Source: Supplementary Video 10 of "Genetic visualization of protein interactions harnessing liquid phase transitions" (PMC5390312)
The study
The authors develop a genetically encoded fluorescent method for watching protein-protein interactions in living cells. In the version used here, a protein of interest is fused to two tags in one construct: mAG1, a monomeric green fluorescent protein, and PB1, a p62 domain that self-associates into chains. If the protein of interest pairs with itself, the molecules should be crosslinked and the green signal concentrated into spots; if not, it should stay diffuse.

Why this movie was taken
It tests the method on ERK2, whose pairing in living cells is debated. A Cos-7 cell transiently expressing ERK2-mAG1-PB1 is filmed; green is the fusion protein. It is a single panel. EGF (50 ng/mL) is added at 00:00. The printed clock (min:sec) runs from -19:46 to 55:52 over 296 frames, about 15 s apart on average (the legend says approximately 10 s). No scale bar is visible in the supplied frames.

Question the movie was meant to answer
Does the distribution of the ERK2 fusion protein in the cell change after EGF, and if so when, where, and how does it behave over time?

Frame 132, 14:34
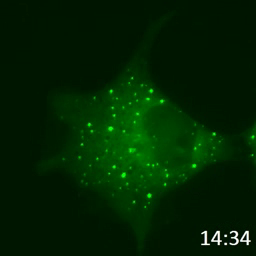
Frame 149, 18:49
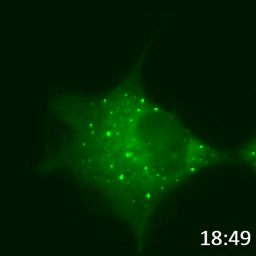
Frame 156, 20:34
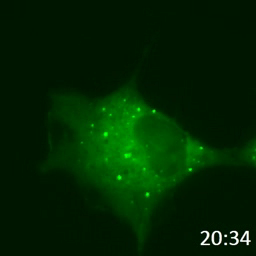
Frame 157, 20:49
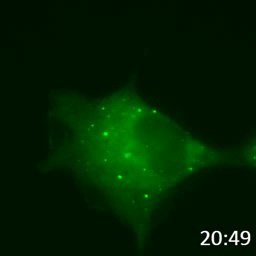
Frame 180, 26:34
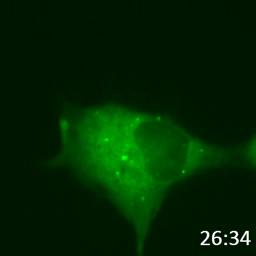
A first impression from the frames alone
Condensates dissolve while the cytoplasmic fusion signal is rising. Seen: from about 14:34 to 31:49 the spots shrink nearly in place while the diffuse cytoplasm becomes much brighter and the cell compacts. Summed signal also rises (earlier notes). Established: at a fixed interaction strength, a higher concentration should favour condensation. Inference: if concentration really rises, the threshold for assembly must rise faster, so contact strength rather than expression or crowding controls dissolution. Thickening of the cell in the light path could account for much of the brightening without any concentration change.

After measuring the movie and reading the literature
ERK2 droplets vanish although the cell brightens
In one cell, ERK2 droplets dissolve after growth factor while the green signal rises, but the cell is also pulling in and thickening and was already brightening, and in a second cell most of the droplet signal is lost before the diffuse signal rises, so a true rise in concentration is not shown.

The deciding tests cannot be run: these movies carry no volume marker and no readout of ERK activity. What follows separates what is seen from what is inferred.

Seen, in one cell. Between about 11 and 31 min after EGF, 127 detected ERK2 droplets become 35 and their light falls to 23%. Median diffuse signal rises 1.74-fold, the outline shrinks to 73% and total light rises 1.29-fold. The trend holds inside each unbroken stretch of the file, despite steps that alter spot light by up to 44% at a frame, and without a cell mask. Tracking finds 49 of 61 bright spots lost. Pasted spots remain detectable in later frames, so haze alone does not hide them.

The brightening has ordinary sources. In widefield a thicker cell looks brighter, and area loss times total rise accounts for the measured change, as a consistency check only. Total light was already climbing 1.6% per minute before EGF. It may be synthesis or maturation, but lamp and display effects are not excluded: in the p53/MDM2 movie the measured total rises 338k to 501k as droplets dissolve, although protein should be conserved.

The second ERK2 cell narrows the claim. Of 19 induced spots, 17 vanish; their light is halved at 12.1 min, with diffuse signal still at 50 and area down 5%. Brightening comes afterwards, and total falls to 0.93. So dissolution with rising total is seen in 1 of 2 cells, and dissolution needs no brightening.

Evidence against my first reading: in the main cell contraction begins before spots are half gone (15.8 against 17.8 min), so it is not excluded as a cause there. And when droplets return at 44-55 min, local diffuse signal rises slightly (88 to 98; core box 146 to 154), so that wave does not separate contact strength from concentration.

Inferred, about 75%: droplets dissolve mainly because EGF-triggered ERK2 contacts weaken. A dimer-competing ligand dissolves the related FKBP12 reporter with diffuse signal flat, and inhibitors of MEK or dimerization reduce ERK2 droplet assembly in the paper. A risen concentration threshold remains untested.

The paper already shows the transient and second wave, and Fig. 6c shows this cell compact and bright at 35 min, but it plots only spot intensity; Supplementary Table 1 adds nothing. The nearest other opened paper, on STAT3, shows the same phosphorylation-linked reversal. What is left is one cell's measurement: a small new case of a known kind.

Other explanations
1. Simple dilution. Needs volume to rise more than 25-29% while area falls 27%. No volume marker; not excluded. Likelihood 0.08.
2. Spots only hidden by haze or defocus. Against: paste-in test, small-first loss over about 15 min, spots visible again in an equally bright contracted cell. For: steps at refocus/codec-like frames cut spot flux by 44%. Main cause 0.05; contributor likely.
3. Diffuse rise is released spot material. S3 diffuse rises 20 to 33-34 on dissolution, but spots were a large share there. Here at most about a quarter of the gain.
4. Contraction, crowding or mechanics dissolves spots. For: in the main cell contraction starts before half-loss (15.8 vs 17.8 min). Against: in S11 half-loss is at 12.1 min with area down only 5%. Likelihood 0.10.
5. Rising total is lamp, gain, neighbour light or display processing. S11 drifts down, but its session is unknown. S3's measured total rises 338k to 501k during dissolution, which should conserve protein: clipping, display and masking can distort totals in these files. Synthesis or maturation is plausible, unproved. Undecided.

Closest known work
PMC5390312 (opened): same cell, reversible puncta read as ERK2 dimerization; no analysis of diffuse phase or shape. PMC5799161 (opened, passages): nearest other paper; homoFluoppi STAT3 puncta form with phosphorylation and fade after cytokine washout as pY705 declines; same contact-strength logic, but a different protein, hours rather than minutes, and no single-cell total/diffuse comparison in passages read. Abstract openings only: PMC12632607 and PMC11443530 (kinase-driven droplet reporters), PMC8289413 (dilute phase need not be clamped in multicomponent condensates). Left as new: only the 1-cell measurement that spot loss coincides with rising total and diffuse signal.

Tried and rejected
Withdrawn: that droplets re-form while diffuse signal is flat or falling; the whole-cell median falls 70 to 63-66 because thin areas re-spread, but local values rise. Withdrawn: that diffuse brightening accompanies dissolution in both cells; in S11 it follows. Neighbour as lamp control: too little in view. Nuclear ratio 0.68 to 0.45 by fixed boxes: uninterpretable in widefield. First tracking script failed. First paste test was too easy, repeated weaker. S11 total spot counts contain a static background of about 50, hence the new-spot tracking; 19 spots, noisy. S5 sampling was coarse (total 1,106k to 1,051k, diffuse 46 to 42). S9 is a field of many cells at 10 min or slower, the spot measure includes texture, and the file has large block artefacts. No volume marker, confocal stack or ERK readout exists, so the deciding tests cannot be run.

